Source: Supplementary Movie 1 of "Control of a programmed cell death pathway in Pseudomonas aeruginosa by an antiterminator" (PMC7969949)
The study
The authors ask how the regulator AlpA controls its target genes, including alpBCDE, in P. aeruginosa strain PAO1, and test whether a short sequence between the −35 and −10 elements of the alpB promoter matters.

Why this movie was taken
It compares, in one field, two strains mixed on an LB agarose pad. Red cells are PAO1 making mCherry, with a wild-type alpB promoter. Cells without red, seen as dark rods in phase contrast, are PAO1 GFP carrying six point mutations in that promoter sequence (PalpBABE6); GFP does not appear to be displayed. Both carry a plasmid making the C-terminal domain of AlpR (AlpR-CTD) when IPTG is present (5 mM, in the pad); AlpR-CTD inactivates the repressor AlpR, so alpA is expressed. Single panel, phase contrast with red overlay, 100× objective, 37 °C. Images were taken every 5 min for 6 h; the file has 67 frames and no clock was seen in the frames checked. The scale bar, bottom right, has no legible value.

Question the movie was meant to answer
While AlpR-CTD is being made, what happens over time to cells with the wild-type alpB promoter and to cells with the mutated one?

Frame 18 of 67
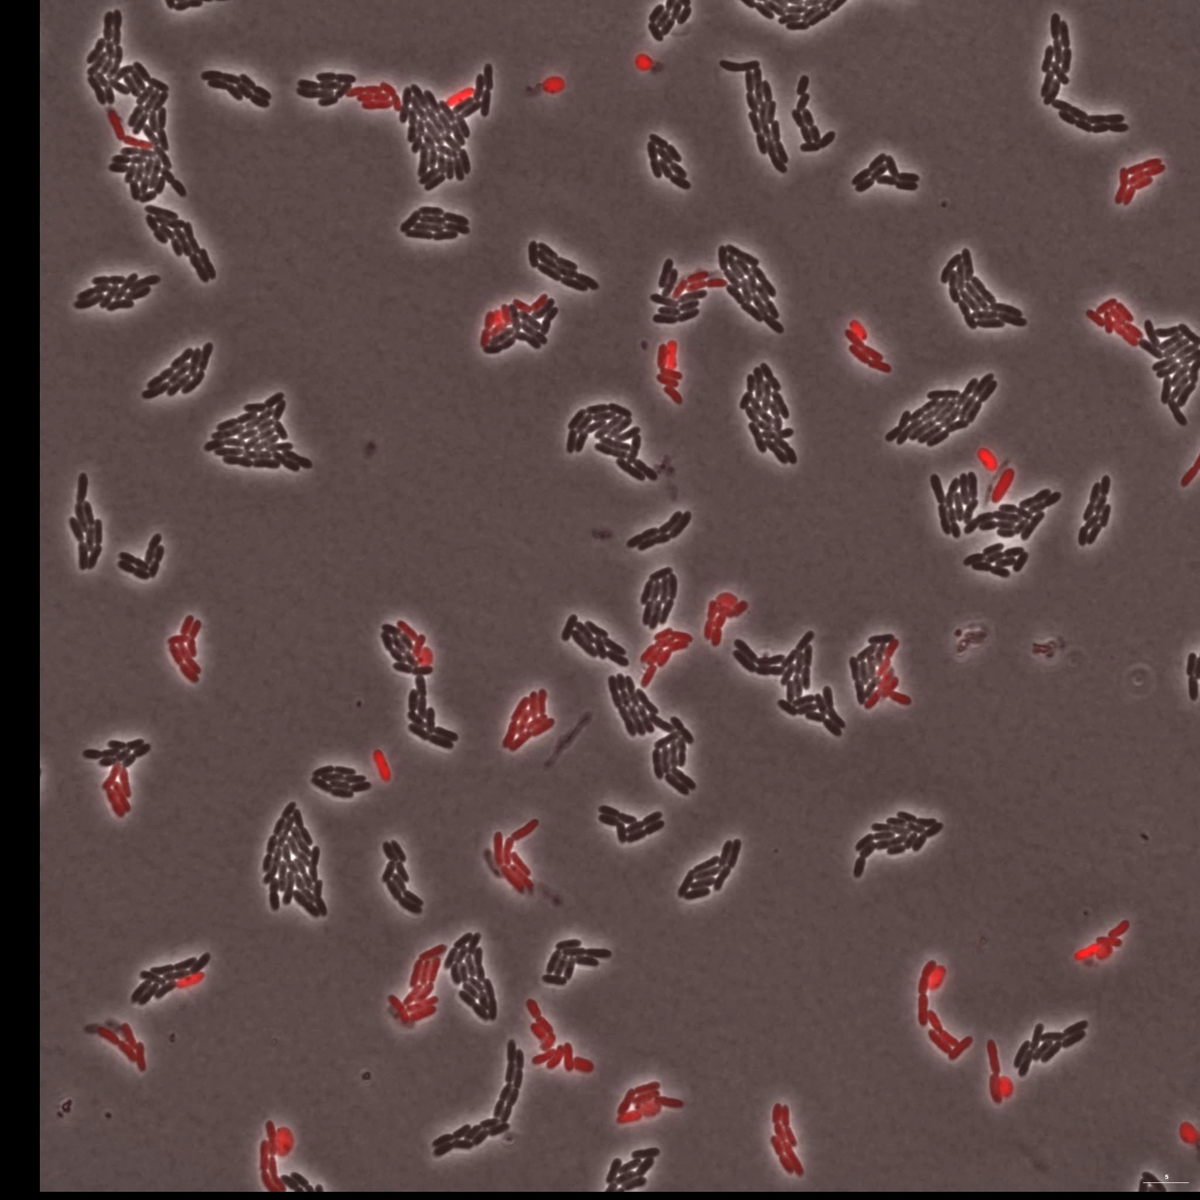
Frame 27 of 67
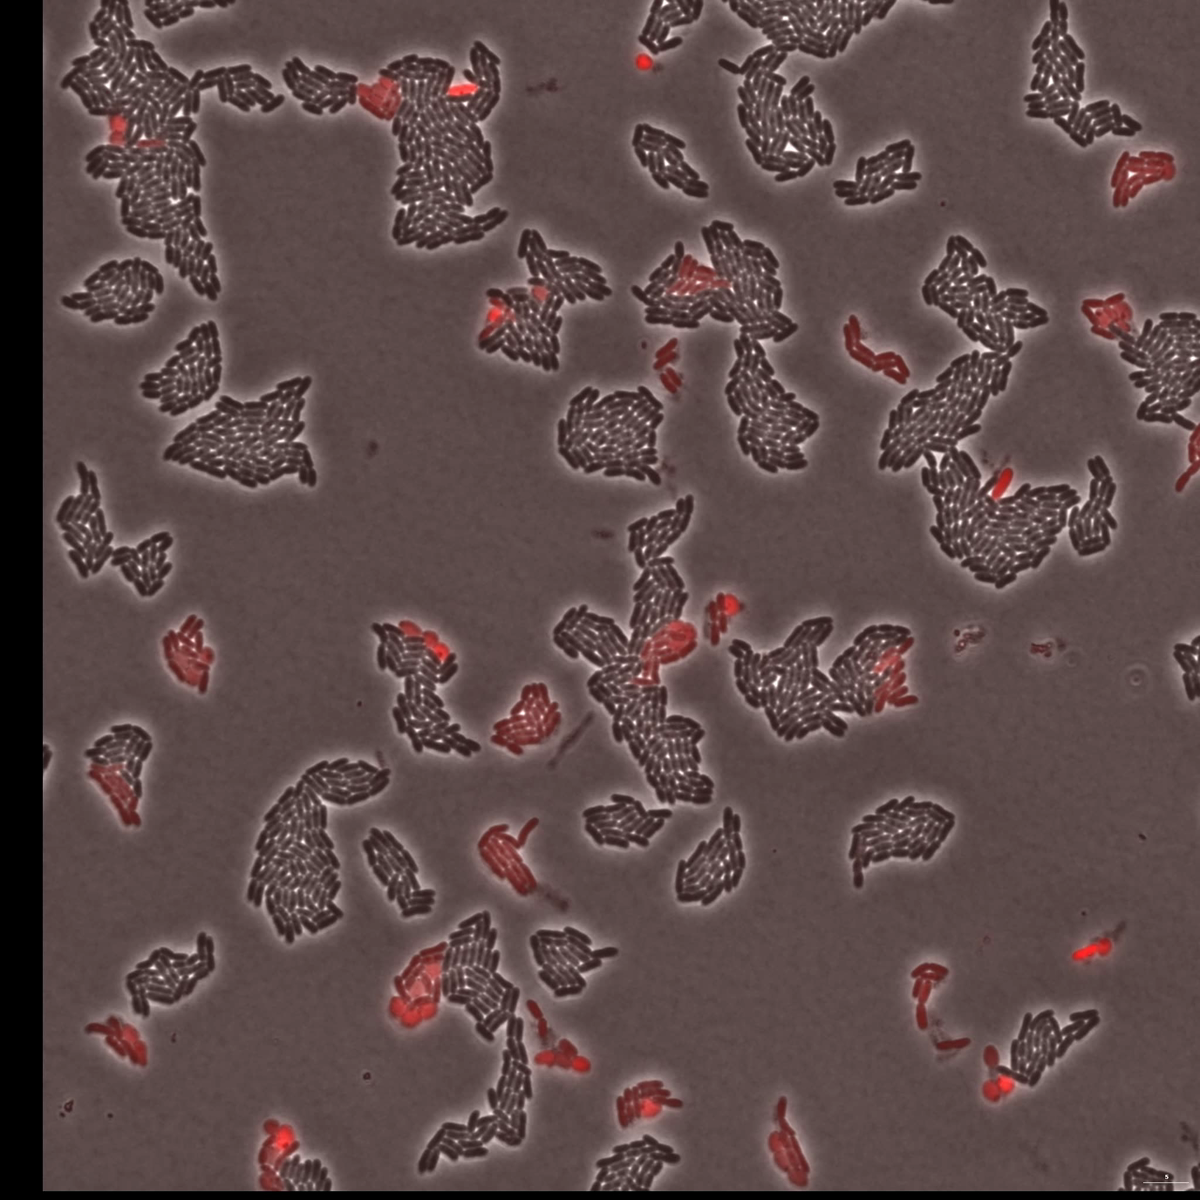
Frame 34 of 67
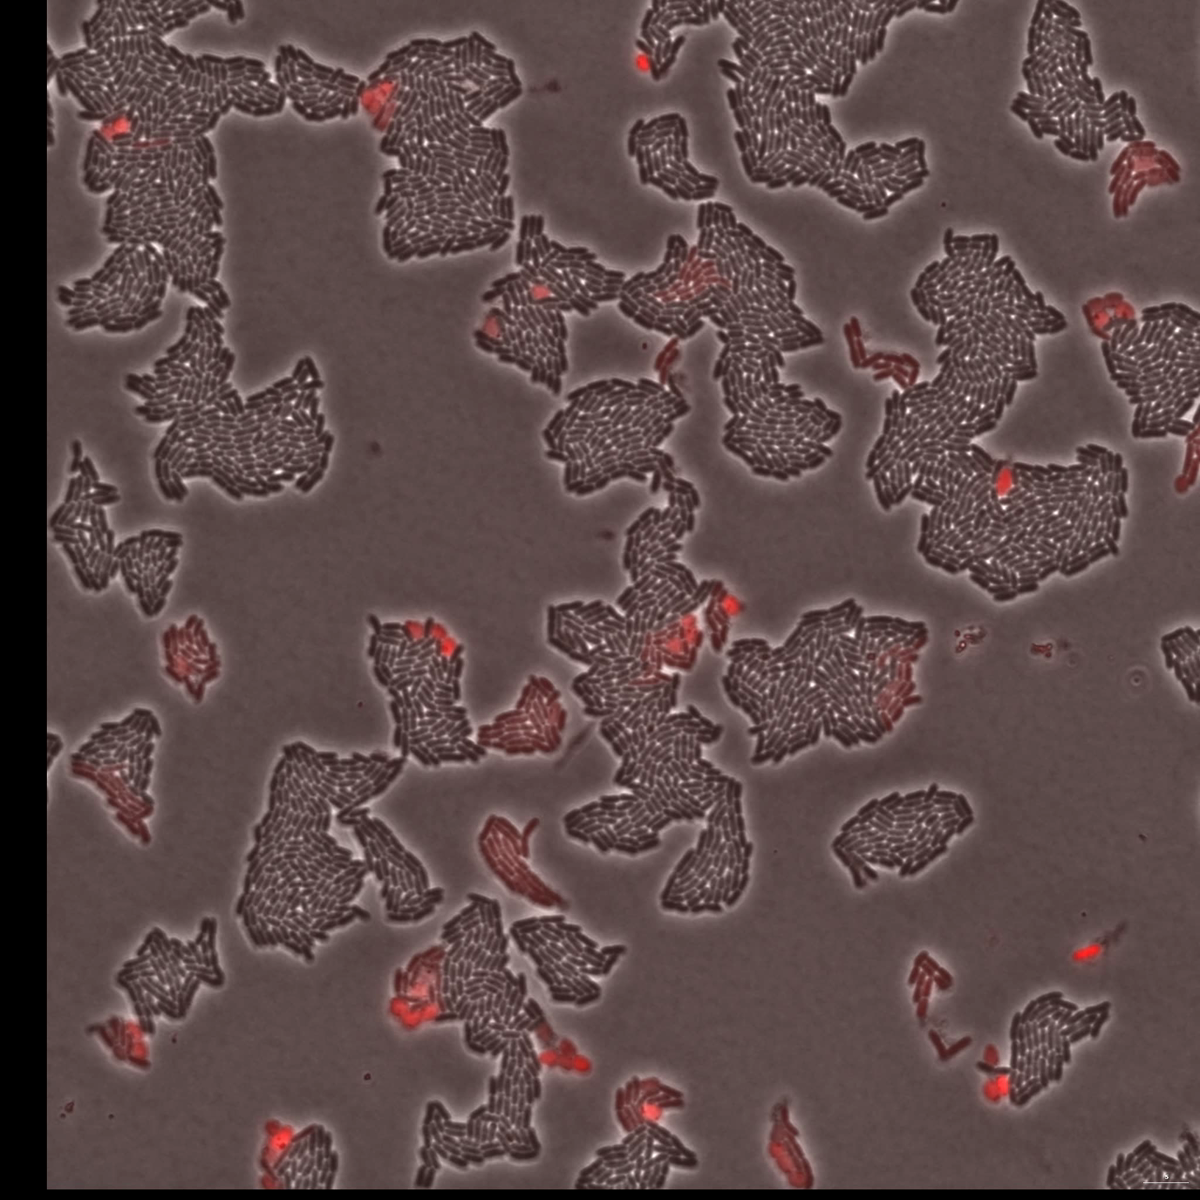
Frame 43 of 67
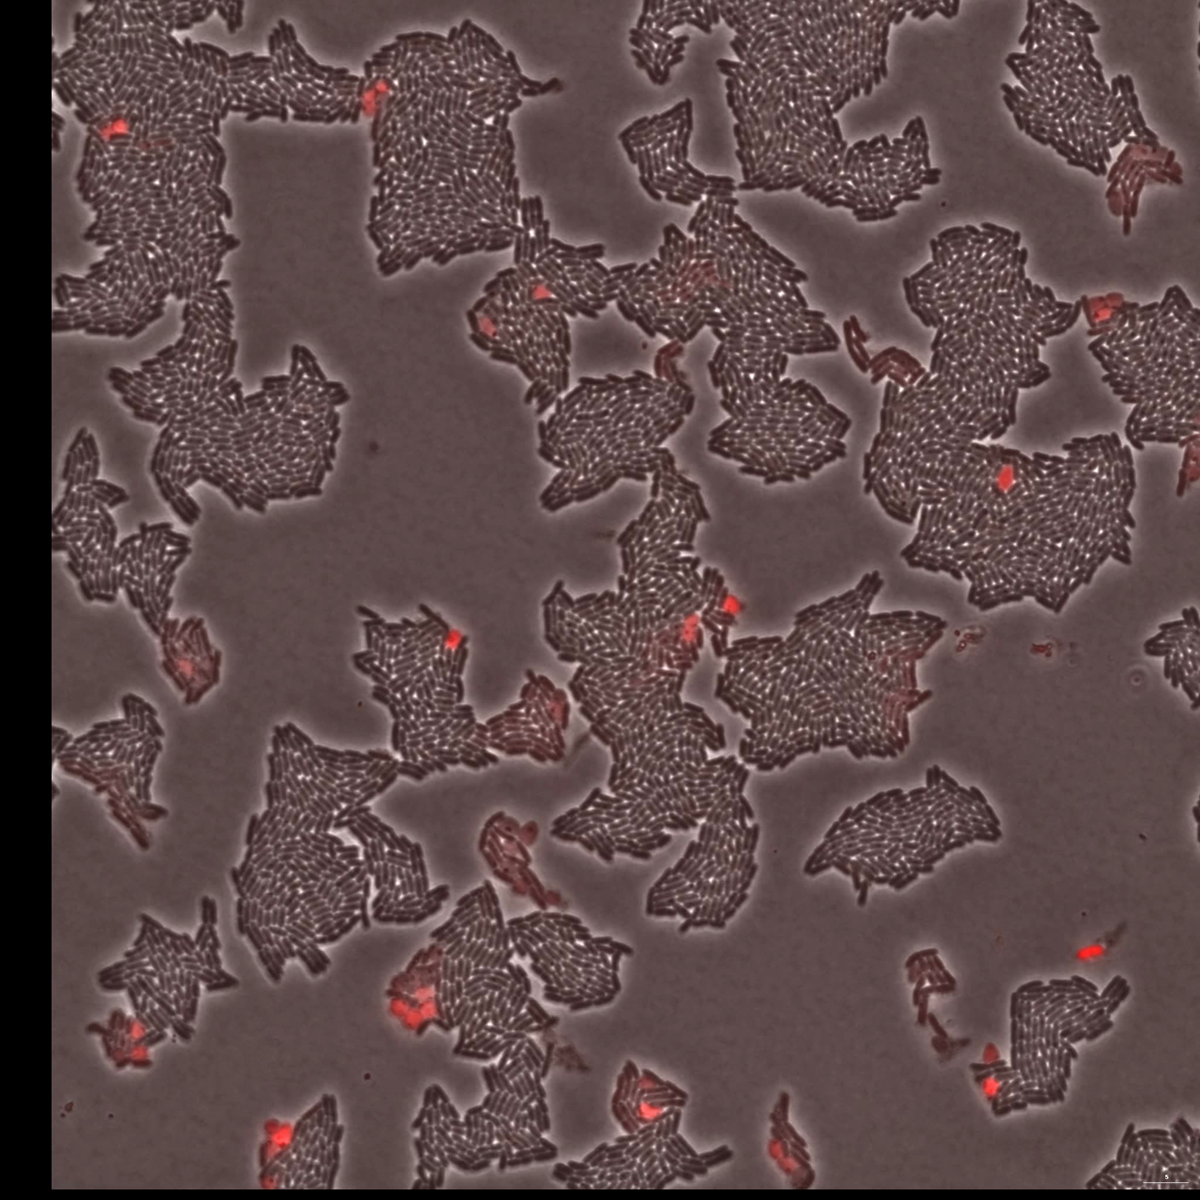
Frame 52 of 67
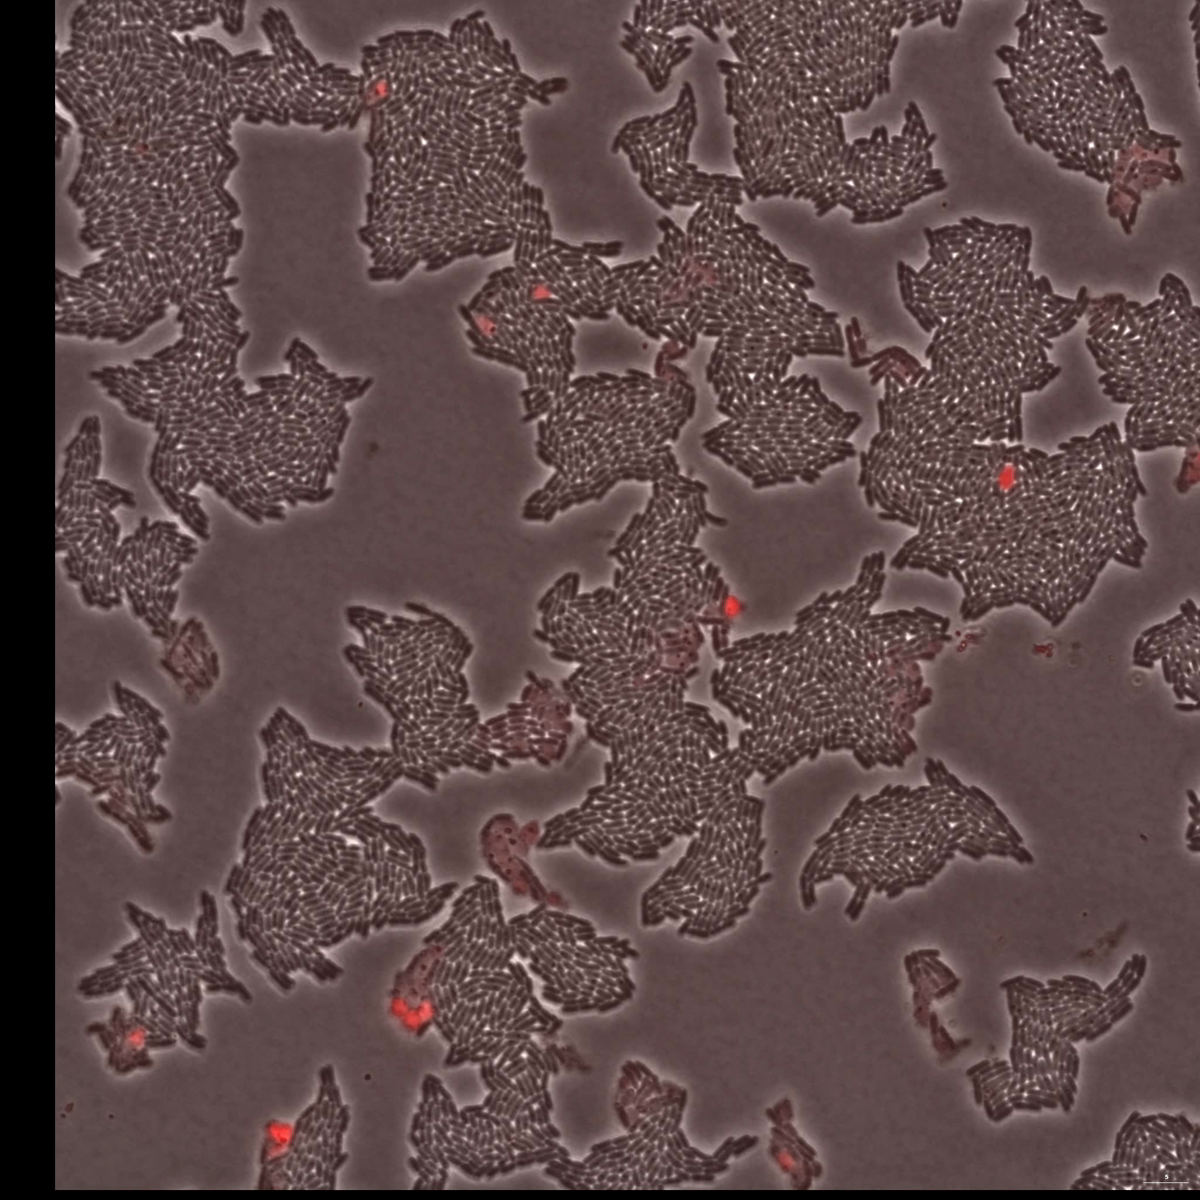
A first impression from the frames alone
Two wild-type sisters merge into one large rounded body that outlives almost every other rounded wild-type cell. Two abutting mCherry sisters swell and lose the line between them at about 50 min. The resulting single body keeps mCherry to the end, more than 4.5 h, while some single spheres burst within 20-30 min. Inference: loss of the septal wall let the membranes fuse. Two membranes enclosing one combined volume would leave spare surface area, which could help the body resist osmotic bursting. The longest-lived body being a fusion product may also be coincidence, as there is only one clear case. Such a body could be a wall-deficient, metabolically living cell rather than a corpse.

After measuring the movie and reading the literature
Half-divided dying bacterium rounds into one body
In one case, a wild-type bacterium caught late in dividing lost its deep waist within about five minutes and swelled into one double-sized round body that was still intact at the end of the film, but the film cannot show that two finished cells fused, and bodies with no such origin also lasted for hours.

No test available here can show whether a septum was closed, whether the wall was lost, or whether origin affects survival: there is no membrane or wall label, frames are 5 minutes apart, and there is one case. 

Turning on the Alp lysis pathway makes wild-type PAO1 rods swell into round bodies that later lose their red protein abruptly. The reader proposed that one body formed by fusion of two sisters and that this made it outlive the rest.

The sequence is real. A red mother rod near the bottom edge develops a waist in frames 7-9. In frame 10 both halves are swollen and the waist is gone; by frame 11 there is one smooth body, still red at frame 67, about 280 minutes later. The mid-cell mCherry dip deepens to 0.73 of its flanks, then disappears (1.01) in one interval. Two pairs that stay separate keep a dip of 0.70-0.84. Eight other rounding cells show no deep waist, so this is 1 of 9. Red is not halved (27.4k before, 31.2k after) and the body covers about twice the area of single rounded cells, so neither half was lost.

Fusion of finished cells is not shown. The waist was only 10-15 minutes old. In dividing cell D a similar dip appeared three frames before its halves behaved independently. Finished sisters swelled at different times in 2 of 2 pairs, whereas here both halves swelled together. I infer an open neck that widened as the wall gave way. Against this, the waist was as deep as in finished pairs, and its phase gap was the largest measured; F's sisters also rounded only one frame apart. Closed-septum fusion therefore stays possible, at about one in five.

The survival argument fails. Bodies without a deep waist also last: I about 175-180 minutes, J about 150, and a single F sister about 165. Shelter by neighbours is no better supported, since G, H, T and U touched cells and still went early. Nor is life shown: brightening is common to most rounded bodies traced, and no regrowth occurs. 

The paper uses the film only for lysis versus no lysis, and Fig. 3g has no shape analysis. The nearest work already reports that 33 of 156 rounding P. aeruginosa cells were dividing and that some round cells persist (PMC4834629). Left as new is one clear view of a deep waist being undone under Alp induction.

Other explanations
1. Fusion of two closed sister cells after septal wall loss, about 20%. For: waist depth and bright gap at f9. Against: synchronous swelling; 2 of 2 finished pairs stay apart as touching round bodies (F about 12 frames, D about 3 frames), although these touch by finished poles. 
2. A hidden partition or overlap, about 5%. For: limited resolution and a dark spot in the body. Against: flat red and phase profiles from f10; single outline, round again at f67.
3. Spare membrane from fusion prevents bursting: not supported. I and J had no deep waist before rounding (0.96-1.06) yet lasted about 175-180 and 150 min, and one F sphere, a single sister, about 165 min. With n = 1 no comparison is possible. Extra surface may be real but would apply to any long cell that rounds.
4. Shelter by neighbours explains long life: a post hoc idea, mixed evidence. Isolated B and E went early and I, J and late F were among cells, but G, H, T and U touched other cells and still went early. No formal test.
5. Living, recovering wall-less cell: cannot tell. Red rises from about 95 to 170 and plateaus, but E reaches 172 and most rounded bodies traced brighten. No regrowth or division by f67. Retained mCherry shows only an intact barrier.
6. Skipped frame or drift: rejected.

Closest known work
Nearest: PMC4834629 (opened in part; explosive lysis in P. aeruginosa, 2016). Same: rods round then burst; 33 of 156 cells that rounded were clearly dividing; 86% of round cells burst within 60 s but some lived much longer; round cells exclude a dead-cell dye. Different: Lys endolysin rather than forced AlpR-CTD; no account of a waist being undone or of fusion in the passages read. What is left as new: one clear view of a deep waist lost in 5 min under Alp induction.
PMC4401780 (opened in part): V. cholerae spheres under wall antibiotics usually start at midcell and survive; P. aeruginosa does similarly on meropenem pads. Different: drug-induced; no merging of sisters in the passages read.
PMC8131026 (opened in part): AlpB as one of three holins in Lys-mediated eDNA release; no merging in the passages read.
PMC9998450 (opened in part): AlpA also raises the amidase AmpDh3 (PA0807). A possible wall enzyme, untested here.
PMC7582836 (opened in part): outer-membrane fusion of Deinococcus grandis spheroplasts at 200 mM calcium; different organism.
PMC6463199 (opened in part): E. coli giant protoplasts; its reference list includes protoplast fusion in E. coli and B. megaterium.

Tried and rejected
Automatic tracking of swollen red bodies gave 59 tracks, but zooms showed that many were parallel rods or packed colonies; its durations are not used. Half-maximum areas for A, F and I at crowded frames merged neighbours (solidity 0.77-0.90) and are not used. G looked bilobed at f9-10, suggesting a second merged body that burst after about 30 min, but its dip is 0.97-1.00, so it is not counted. The V frame 13 profile crossed neighbours and is discarded. Red in a fixed window around A includes relatives and is not used. An earlier version listed T and V as isolated early-bursting bodies; a check shows T pressed against a relative and V beside one, so shelter by neighbours is no longer favoured.

